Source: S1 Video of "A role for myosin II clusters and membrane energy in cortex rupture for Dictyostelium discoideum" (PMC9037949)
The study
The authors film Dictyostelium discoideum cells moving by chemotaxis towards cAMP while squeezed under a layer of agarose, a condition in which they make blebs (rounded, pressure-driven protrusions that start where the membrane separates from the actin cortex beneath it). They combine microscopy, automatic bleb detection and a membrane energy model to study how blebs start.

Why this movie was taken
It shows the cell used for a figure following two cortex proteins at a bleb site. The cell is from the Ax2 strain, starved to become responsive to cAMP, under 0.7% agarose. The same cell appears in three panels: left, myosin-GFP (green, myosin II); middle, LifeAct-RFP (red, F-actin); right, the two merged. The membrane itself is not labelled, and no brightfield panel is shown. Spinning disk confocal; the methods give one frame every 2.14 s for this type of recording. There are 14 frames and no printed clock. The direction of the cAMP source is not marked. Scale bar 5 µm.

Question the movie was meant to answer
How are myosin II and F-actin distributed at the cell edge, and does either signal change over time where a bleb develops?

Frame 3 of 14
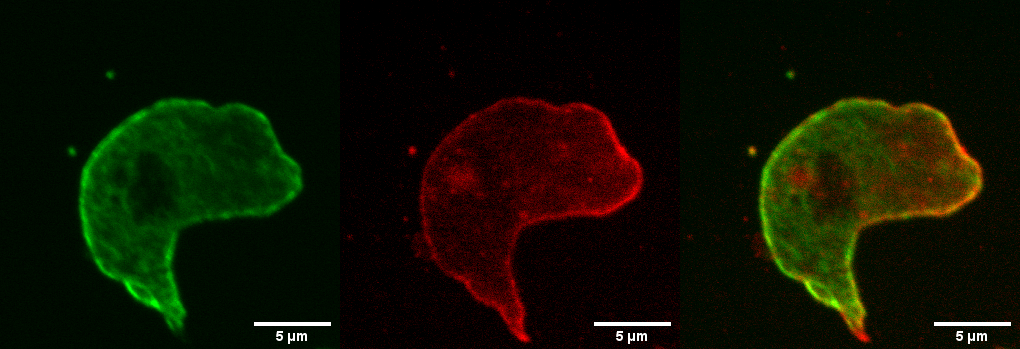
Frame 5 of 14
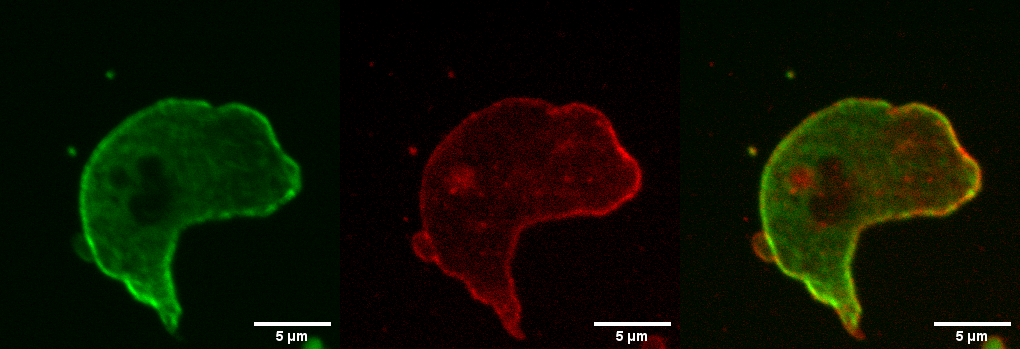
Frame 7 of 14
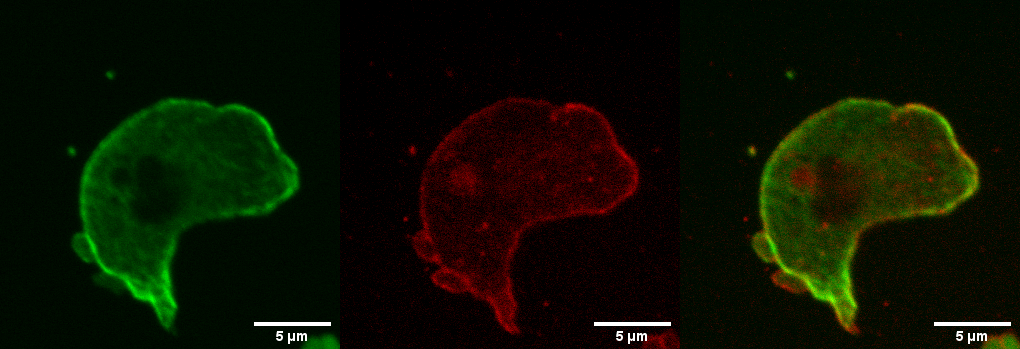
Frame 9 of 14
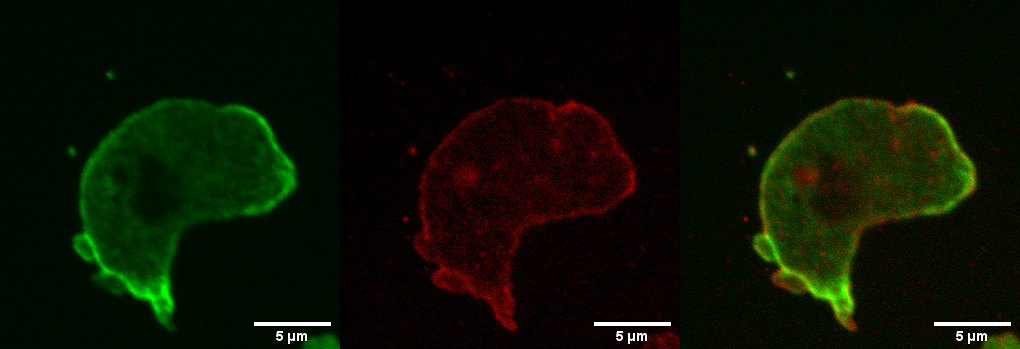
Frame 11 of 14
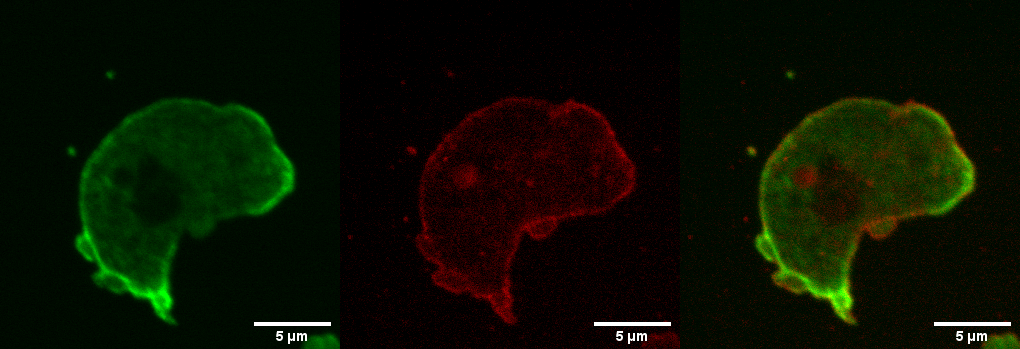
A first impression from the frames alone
Myosin II outlasts the F-actin reporter on the old cortex beneath a bleb. At the first bleb, LifeAct on the base falls to the level of the bleb interior by about frame 9. Myosin-GFP on the same line stays bright, and locally brightens, until about frames 12-14. At the concave bleb, myosin gathers on the base as LifeAct there weakens. A motor staying after its track appears to go is unexpected for simple scar disassembly. By inference, myosin may compact and help break down the scar, may form filaments that disperse slowly, or may sit on actin that LifeAct reports poorly. RFP fading lowers sensitivity, but LifeAct stays visible on the nearby rim.

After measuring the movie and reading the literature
Motor protein builds up on abandoned bleb cortex
In one squeezed amoeba, the motor myosin II built up on the cortex left behind at three of three new blebs while the actin signal faded at two of them, as the source paper itself reports and plots; the movie does not show that myosin stays after the actin is truly gone.

A bleb forms when membrane lifts off the cortex; the cortex left behind, the actin scar, then dissolves. The reader saw myosin II outlasting the actin reporter on scars in this one cell.

The strong form is not established. Loss of LifeAct with myosin remaining appears at 1 of 3 new blebs, in one frame, f12 (myosin 53±3, LifeAct 3±4). New blebs show in red before green, so red was probably exposed later; shifting by one frame removes that gap. LifeAct at this bleb dips at f9 but is measurable at f10-11, and at the other two it is still present at f14. The tests that would settle it, a second actin probe and swapped colours, cannot be run here.

The weaker form holds. Base myosin rises at 3 of 3 new blebs, and LifeAct declines at 2 of 3. At bleb 1 myosin contrast goes from 80 to 135 between f3 and f6 while LifeAct goes from 43 to 26. Had LifeAct followed myosin with the measured fading, f9-12 should show 42, 33, 26 and 19; 6, 16, 14 and 3 were seen. The divergence survives different line placements and an exposure shift, and undisturbed cortex keeps its actin ridge. An older loop near the tail also carries less LifeAct than its myosin predicts at f1-4, though not none, and its origin is unknown.

Some measurements go against the reading. Cortex just above bleb 1 also gains myosin early, 147 to 172, before falling, so part of the rise may be regional. LifeAct at bleb 1 declines unevenly, and at bleb 2 it first rises. At bleb 3 its trend is unreadable.

My explanation is that myosin collects on, or leaves slowly from, a thinning actin scaffold. Cause is untested. At bleb 1 the rise follows detachment (125 and 133 before and at opening, then 172-194), so it gives little support to the authors' pre-rupture role.

The paper already reports this. Its video title is 'Myosin accumulation prior to cortex degradation during bleb stabilization'. Fig 5C, 39 blebs from 19 cells, has LifeAct peaking near 4 s and myosin near 13 s, and the Discussion proposes that myosin helps disassemble the scar. Figures 2-4, 6 and S3 and the two PDFs add no timing. The nearest other paper gives scar half-lives and coronin on scars. What is left as new is the single unresolved frame.

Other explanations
(a) RFP fading and low red signal. For: whole-cell red halves; weak LifeAct persists at bleb 1 f10-11 and at blebs 2 and 3 f14. Against: tracking test, retained red ridge on reference cortex, and a tail loop low in LifeAct at f1-4 before most fading. Whole cause 10%; about 50% as cause of the apparent complete loss.
(b) Red exposed after green. For: blebs 1 and 3 show in red first. A one-frame shift removes the f12 gap (myosin -0.03, LifeAct 0.13) but not the divergence at f4-10. Whole cause under 3%. Exposure order is inferred, not given in the Methods passages read.
(c) LifeAct reports scar actin poorly. Untestable with one probe; 20-25% as a contributor.
(d) Compaction of the scar concentrates myosin. It should also concentrate LifeAct, which does not rise at bleb 1; base length not measured; 10% as a contributor.
(e) Regional myosin rise along the flank. For: 147→172 just above bleb 1 at f1-4. Against: that stretch is falling by f5-8 while the base stays high. 15% as a contributor to the early rise.
(f) Neighbouring or out-of-focus cortex in the line: likely at bleb 2, unlikely at isolated bleb 1.

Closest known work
PMC9037949 (opened, source) is nearest: same cell, same lag, 39 blebs from 19 cells. Left as new: only a possible single frame of myosin with no detectable LifeAct at 1 of 3 blebs.
PMC7007555 (opened passages): F-actin scars dissipate with half-life 4±1 s, 11±1 s under 400 Pa; coronin relocates to scars and may help break them down; myosin II goes to the cortex under load. No myosin timing on scars in the passages read.
PMC5532237 (opened passages): the scar is left and degraded, argued to be intact at blebbing. No myosin scar kinetics in the passages read.
PMC5800805 (opened passages): LifeAct-mRFP with GFP-MHC in blebbing cells, myosin at the rear; no scar timing in the passages read.
PMC12699424 (opened, abstract only): old cortex degraded as a new one forms; partial retraction without myosin II.
PMC3998804: tried, not in the open collection.

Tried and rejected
Tested as explanations and not sufficient: drift; misregistration (±2 px for the red ridge gives only 9±2 at f9 and 5±4 at f12); line placement (27 variants); fading; exposure lag (insufficient for the divergence, sufficient for the f12 gap). Bleb 3's LifeAct ratio was dropped because its f11 baseline is not different from zero. The tail loop was measured but not counted as a scar. Not possible here: second actin probe, swapped colours, FRAP, inhibitors, other movies. Not done: a separate focus test and scar length. Searches returned no other paper that by its title and opening times myosin against actin on scars.

